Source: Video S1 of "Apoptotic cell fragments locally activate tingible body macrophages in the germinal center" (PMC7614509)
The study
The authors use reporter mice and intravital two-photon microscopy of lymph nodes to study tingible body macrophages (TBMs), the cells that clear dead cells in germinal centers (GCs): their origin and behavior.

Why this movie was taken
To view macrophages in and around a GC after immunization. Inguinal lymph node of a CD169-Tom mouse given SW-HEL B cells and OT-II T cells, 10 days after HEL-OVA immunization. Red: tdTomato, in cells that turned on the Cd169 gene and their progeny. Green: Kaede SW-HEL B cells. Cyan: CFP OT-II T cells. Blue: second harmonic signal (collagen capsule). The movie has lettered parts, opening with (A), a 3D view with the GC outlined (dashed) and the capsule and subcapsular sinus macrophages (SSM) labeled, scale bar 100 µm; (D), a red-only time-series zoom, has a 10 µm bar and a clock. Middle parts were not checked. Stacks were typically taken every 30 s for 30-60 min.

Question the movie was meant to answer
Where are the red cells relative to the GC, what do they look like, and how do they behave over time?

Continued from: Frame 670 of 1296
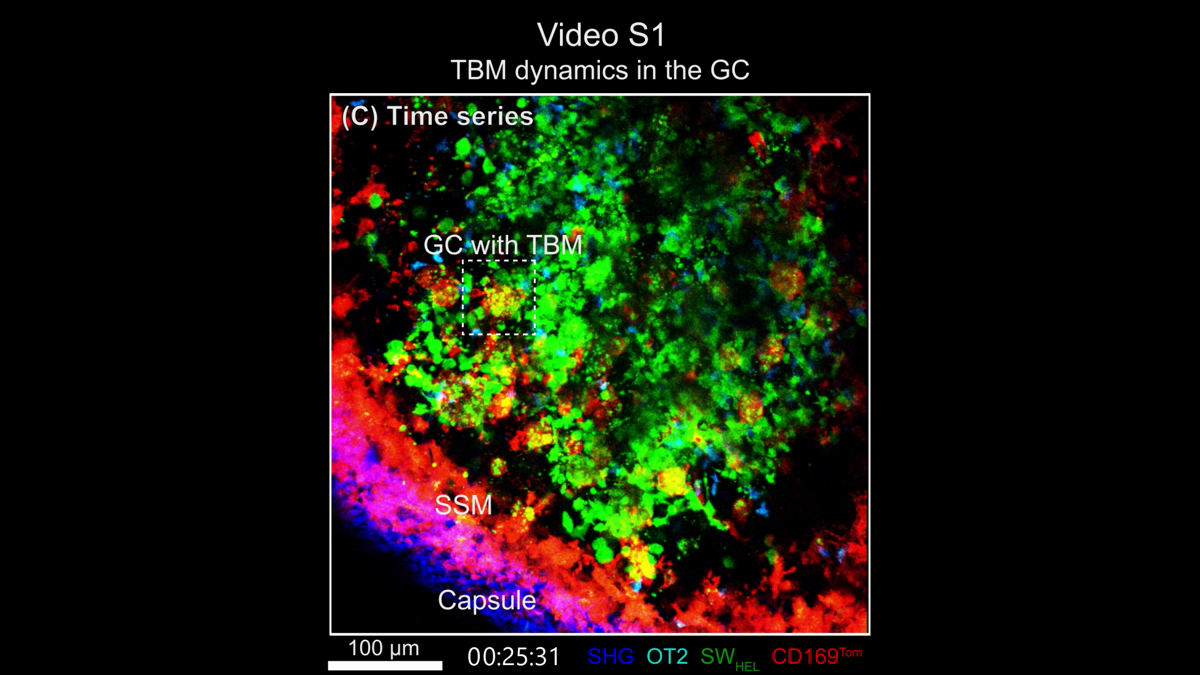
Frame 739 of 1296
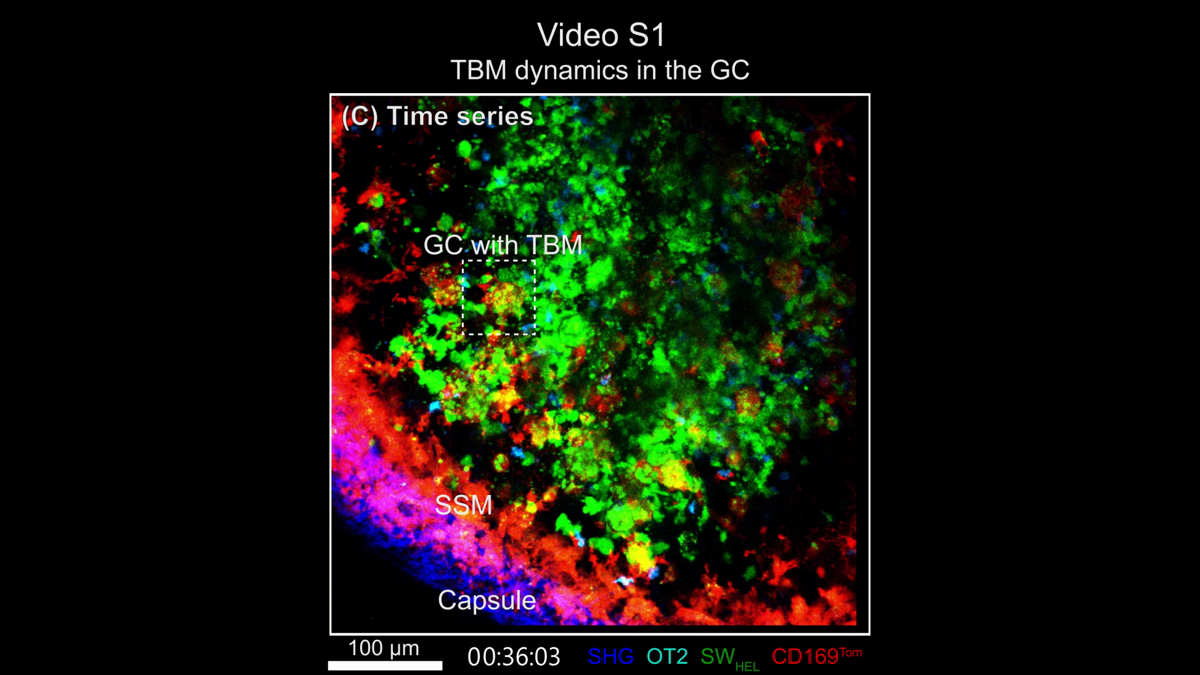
The marked TBM now takes hold of a Kaede-labeled body without leaving its post, the clearest capture in this movie. At 25.5 minutes that body, smaller than most B cells nearby, lies free on the TBM's capsule side with almost no tdTomato around it. By 27 minutes a tdTomato process has reached it from the TBM and tdTomato at its rim has risen about threefold; by 28–29 minutes the process largely wraps it. The TBM's own brightness is steady during this minute or two, and a free Kaede-labeled cell beside it shows no such rise, so recovering signal cannot explain the change. By 33 minutes the body has turned from smooth to patchy, and at 36 it hangs on a stalk just outside the TBM. A phagocytic process gripping a dying B cell or fragment fits best, but no death marker is present, closure is not resolved, and overlap in depth could add to the wrapping.

The large double-labeled bodies keep their places, most shifting by 5 µm or less over these ten minutes, through 36 minutes of recording. OT-II T cells come and go beside the one nearest the subcapsular macrophages. At the GC border a long, thin Kaede-labeled cell or process bends, then shortens, probably a B cell squeezing through a narrow space.

On the marked TBM's flank, the tdTomato loops stay empty of Kaede and shrink back toward the body. A dark gap opens there, partly bordered by tdTomato; it could be an unlabeled cell or space between cells.

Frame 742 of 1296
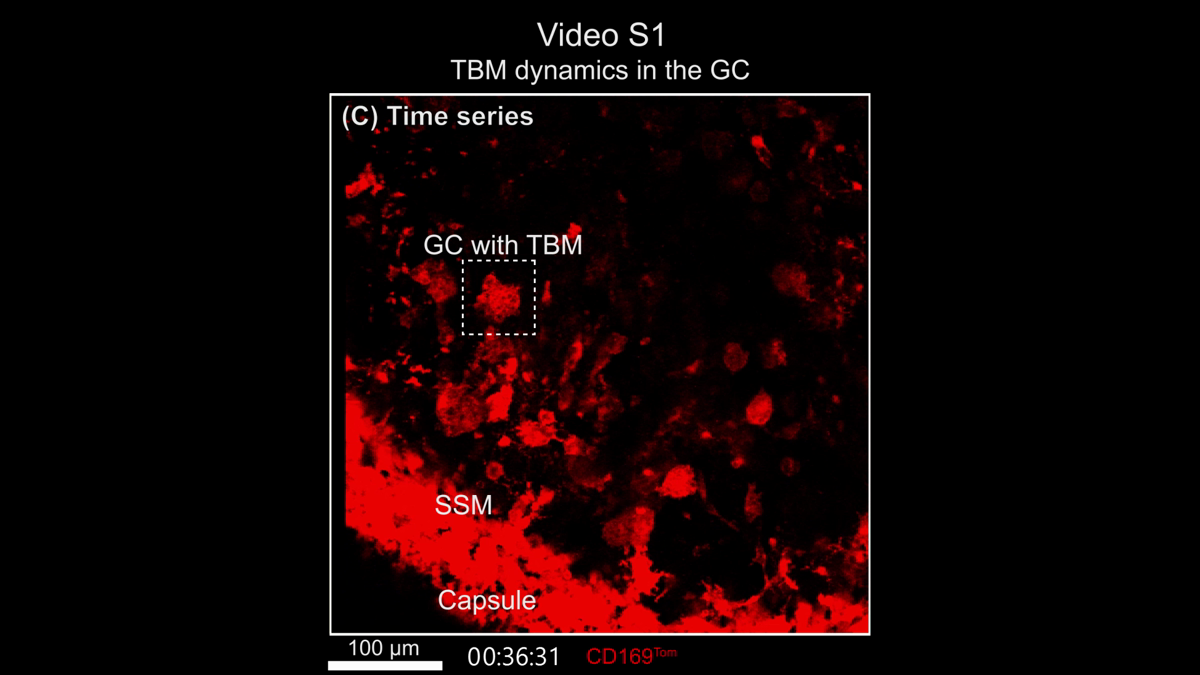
Hiding the lymphocyte signals exposes the macrophages' own bodies, and these look built for storage and digestion. The clock still reads about 36 minutes, but the cells are back in the arrangement and shapes of the first moment of the recording, so a replay in tdTomato alone has begun. Differences from the moment before are therefore the difference between the recording's end and its start, not sudden movement.

The marked TBM is a lobed cell, about 35–40 µm across, whose tdTomato is pitted by many small dark holes and which has no process on its capsule side at this early time. Cytosolic tdTomato excluded from phagosomes would look like this, although single Kaede granules cannot be matched to single holes at this resolution. Toward the subcapsular layer, a tdTomato ring about 15 µm wide surrounds a hollow where the first moment of the full-signal recording showed a Kaede-bright core, as if a phagocyte enclosed a B cell or its remains.

At least one granular Kaede cluster that I suggested sat in an unlabeled phagocyte coincides with a dim, mottled tdTomato body about 45 µm wide, so its host is probably a Cd169-lineage macrophage masked by Kaede.

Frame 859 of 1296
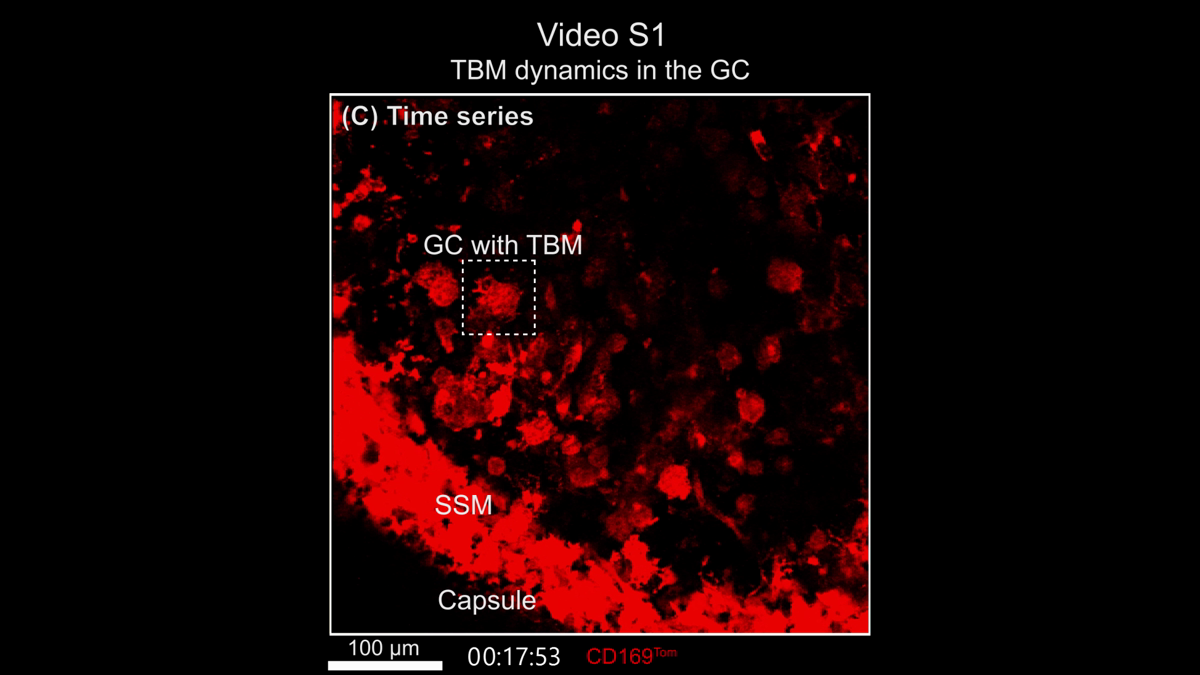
The TBMs hold their ground while their edges keep changing, which fits cells that probe from a fixed post. This replays the earlier recording in tdTomato alone, from its start to about 18 minutes, and is not independent evidence for staying put. The marked TBM's body remains in place, but its outline changes from blunt lobes to fine projections, including a branching finger on the flank facing its neighbor at 18 minutes. That finger lies where the full-signal version showed T cells and B cells passing, so it could touch them, though none is seen caught there.

tdTomato drops everywhere at 11 minutes and stays low except in a single bright stack near 18 minutes, the moment shown last. Kaede and collagen held steady at those clock times, so tdTomato detection probably changed, not the cells. All cells also shift together near 12–13 minutes and return, so small displacements of the subcapsular border should not be read as migration. The roughly 40 µm TBM nearest that layer shows a clear rounded hollow, as expected of a corpse-sized phagosome; a dark spot was already there at the start, so it did not form now. The small tdTomato ring toward the capsule persists but looks more filled, so its hollow cannot be followed as digestion.

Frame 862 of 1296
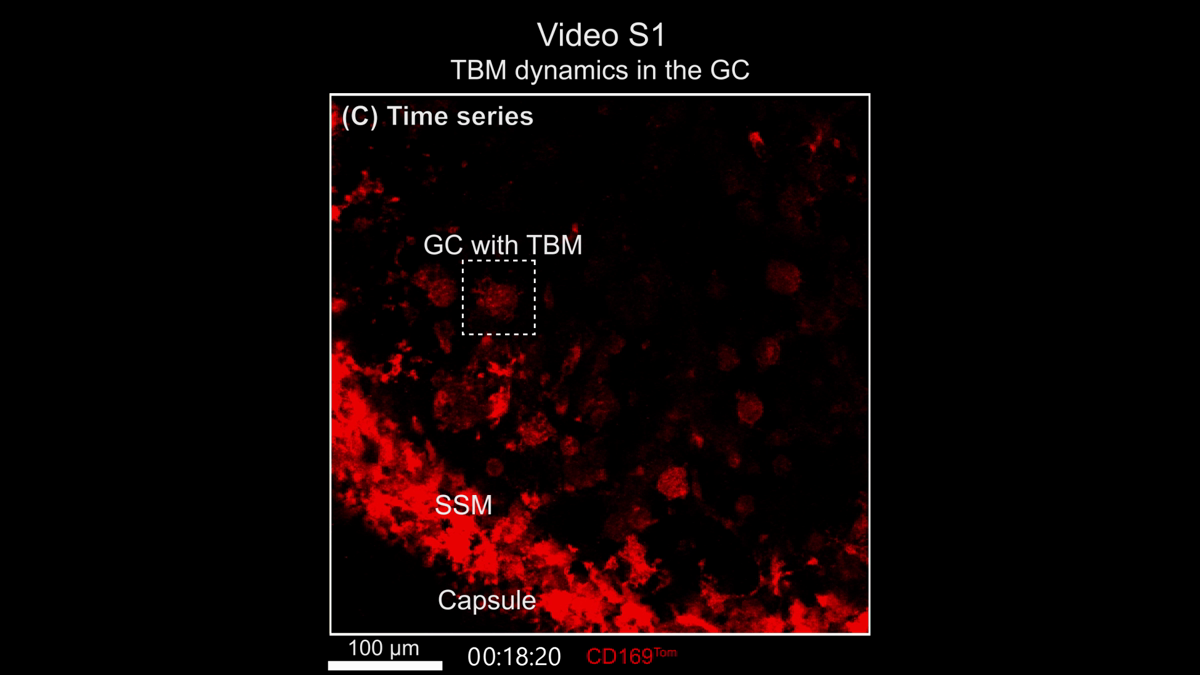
The TBMs keep their posts. Within 27 seconds, tdTomato dims in every Cd169-lineage cell at once, much too fast and too uniform for loss of a stable protein. The preceding bright moment was a single stack in an otherwise dim stretch that began at 11 minutes, so this is a return to the weak signal rather than a new event in the cells.

The weaker signal exposes structure that brightness had hidden. The subcapsular macrophages separate into an irregular mesh with dark gaps up to about 12 µm wide, which could be sinus space, unlabeled lymphocytes or vacuoles, so the solid, continuous sheet I described was partly saturation. The marked TBM keeps its place and a finely mottled body, as expected of cytoplasm crowded with phagosomes, though its fine projections are now too faint to judge as withdrawn or extended. The roughly 40 µm TBM nearest the subcapsular layer also stays put, but its rounded hollow is less distinct, which cannot be read as digestion.

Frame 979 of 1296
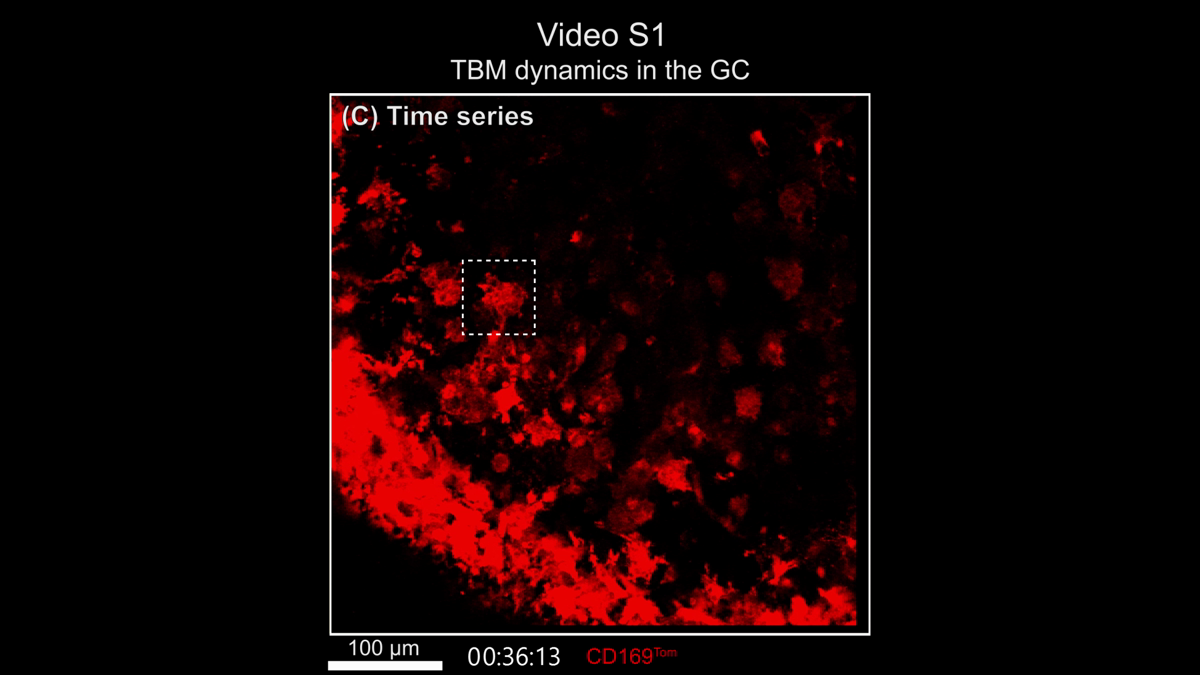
The TBMs keep their posts through 36 minutes but reach out from them, which fits macrophages that wait and probe rather than hunt. The marked TBM's flank fingers are already branched at about 22 minutes, before tdTomato recovers in all Cd169-lineage cells by 24. By 36 minutes, a thin process roughly 16 µm long runs from its body toward the macrophages on its capsule side. It was absent at the start of the recording and lies exactly where the full-signal version showed a Kaede-labeled body being wrapped at 26–28 minutes. The process is therefore probably the arm that holds that body, not a random extension, although the cargo is hidden in this view. Such reach would let a stationary cell take dying B cells or fragments from beyond its own margin.

Beside the large TBM nearest the subcapsular layer, a brighter tdTomato-positive cell goes from branched to compact, then to a short-armed star without leaving. Its smooth, unpitted signal could mean a lightly loaded macrophage, or saturation. The small round body toward the capsule also persists, with no clear sign of digestion.

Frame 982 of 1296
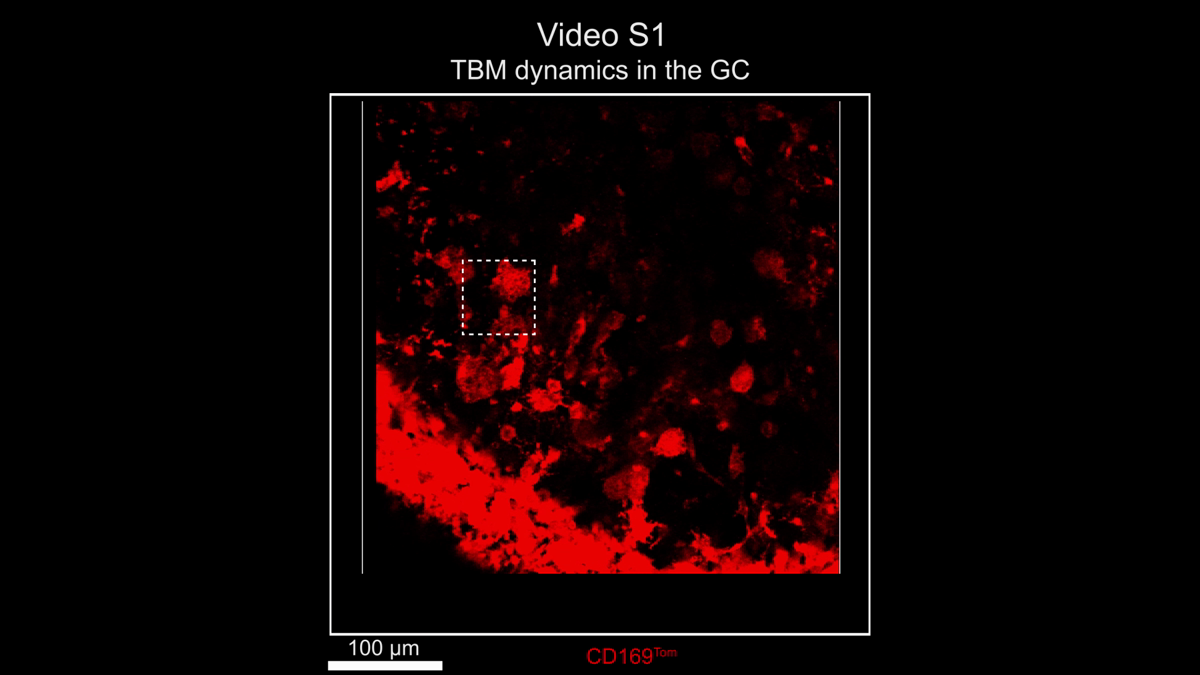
The macrophages did nothing new here: the clock is gone, the picture is slightly reduced as the view starts closing in on the marked TBM, and the cells are back at the first moment of the recording. Comparing this start with the end at 36 minutes, the TBMs keep nearly the same arrangement, which fits bodies that stay at their posts.

Their shapes differ more than their positions. At the start the marked TBM is compact and pitted, without the thin capsule-side process, so that process formed during the recording. A separate dim, mottled body lies farther along the same side. The small body toward the capsule starts as a ring with an open hollow, whereas it looked filled at 36 minutes. Closure of a phagosome or digestion of its contents could explain that, but so could a depth shift.

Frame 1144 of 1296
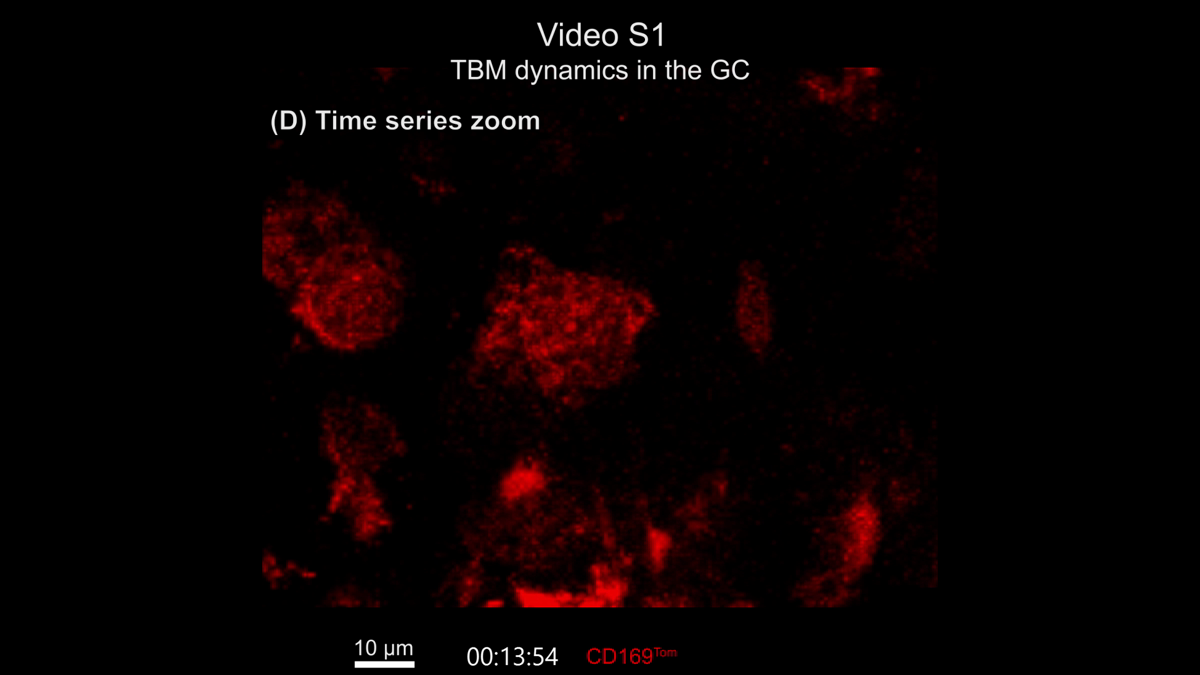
The marked TBM probes from a fixed body: over about 12 minutes it stays within a few micrometers while its margin remodels. The upper lobe, broad and hollow at 1.5 minutes, narrows to a finger by about 10 minutes, when a short spike also shows on the lower edge. By 14 minutes the far flank has become angular and pointed. Actin-driven protrusion and retraction would probably act at this pace, although the weak tdTomato after 11 minutes hides fine tips. That loss recurs at the same clock time as before, so this replays the same recording and adds detail rather than independent evidence.

At this scale, tdTomato forms a mesh around many dark pits about 1–2 µm wide. They fit phagosomes holding fragments, since a whole B-cell corpse should leave a larger hole. The zoom's scale bar makes the same cells about a quarter smaller than the wide view's bar does, so the TBM is nearer 30 µm here, and sizes compare safely only within one view. The dim mottled neighbor toward the capsule is clearly a separate body, with a thin strand beside it near 10 minutes. Lymphocytes are hidden here, and the full-signal version of these same minutes shows no clear capture by this cell.

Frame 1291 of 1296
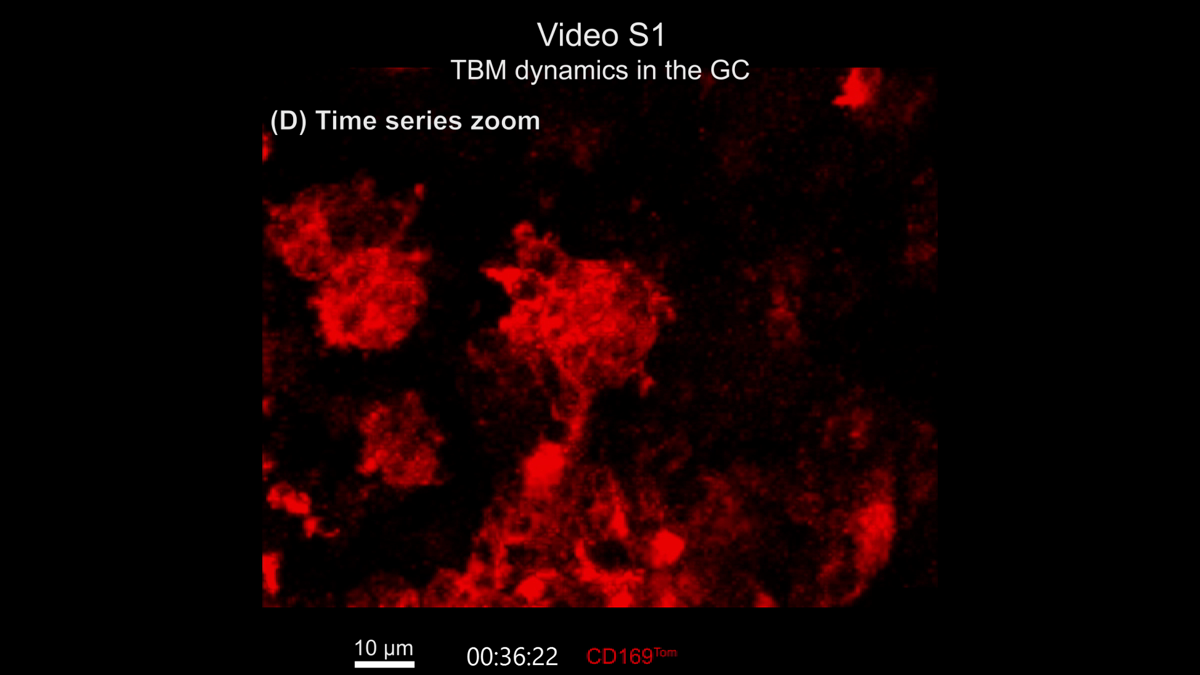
The marked TBM catches its target by reaching out while its body stays within a few micrometers of its post. Fingers sprout from its flank by 17.5 minutes and branch by 21, before tdTomato recovers throughout the tissue, so recovery alone cannot explain them. Their tips curl into hollow loops about 5 µm wide that draw back against the margin by about 30 minutes. They look like phagocytic cups, but at the same clock times the full-signal version shows no Kaede or CFP inside them, so they held an unlabeled cell, unlabeled debris or fluid, or nothing.

The capsule side is different. A ring about 4 by 7 µm appears from about 26 minutes, becomes a speckled ball by 33, and by 34–36 a stalk roughly 12 µm long on this bar, with a side loop, joins the TBM to the bright compact cell. In the full-signal version, the ring formed around a Kaede-labeled body that had been bare until 25.5 minutes, and that body turned patchy as the ball became speckled. Ring, ball and stalk are therefore best read as one process wrapping and holding cargo. The stalk's continuity with the body makes the marked TBM its most likely owner, though the compact cell touches the far end and could share the hold. Complete engulfment and digestion are not shown.

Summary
The GC pairs crowded B cells, many of which die (known from other work), with spaced phagocytes that clear them. In the 3D views and depth scan, without real time, Cd169-lineage macrophages line the inside of the capsule. Separate mottled cells lie in and around the Kaede-labeled B-cell mass. The depth scan showed that much of the mixed rim was projection, but many single-plane cells, including the giant oval, still carried both tdTomato and Kaede, probably B-cell remains.

One recording of about 36 minutes was shown three times. The marked TBM and its large neighbors stayed within about 10 µm, most of it movement shared with the tissue, while B cells and OT-II T cells rearranged around them. The marked TBM's margin kept remodeling: flank fingers sprouted by about 15–17 minutes, branched by 21–22 and closed into loops without Kaede or CFP. On its capsule side, a bare Kaede-labeled body was wrapped by a tdTomato process at about 26–28 minutes, turned patchy by 33 and hung on a stalk at 36. tdTomato fell in one step at 11 minutes and recovered by 24, with one bright stack near 18; Kaede and collagen signals held, so the change was in detection. Digestion was not followed.

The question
The movie answers most of this. Location is clear: Cd169-lineage cells form a subcapsular layer, with discrete cells in and around the GC (frames 1, 337, 403–502), although deep signal loss may hide some. Shape is fairly clear: TBMs are large, about 20–50 µm on the wide view's bar, lobed and pitted, many with Kaede granules (505, 670, 742); the zoom's bar gives values about a quarter smaller. Behavior is clear for position: bodies stay put while lymphocytes move (505–739), and processes remodel (595–739, 1144–1291). One probable capture by a reaching process is visible when the full-signal and zoomed versions are matched by clock (664–739, 1225–1291). This supports waiting and reaching over hunting, but rests on one cell, and the replays add no independent evidence.

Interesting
1. The marked TBM's ring closed around a Kaede-labeled body smaller than most nearby B cells within about two minutes, then held it on a stalk beside a tdTomato-bright cell. I am fairly sure of the wrapping, moderately sure it is phagocytosis, and unsure whether the target was dead. Faster, finer stacks with a caspase or phosphatidylserine sensor in B cells would test this.

2. Kaede granules persisted for 36 minutes, so degradation may be slow, or Kaede may resist it. Persistence is fairly sure for the population, but not for individual granules. Photoconverting Kaede inside one TBM and tracking it, alongside a lysosomal pH probe, would measure turnover.

3. Loaded cells sit beyond the dense B-cell mass, and a strand near the subcapsular layer carries Kaede specks. Dying B cells, or their fragments, may be cleared outside the GC too. Confidence is low to moderate, since surface-attached fragments or overlap could mimic uptake. Sections stained for LAMP1, cleaved caspase-3 and GC borders would separate these possibilities.

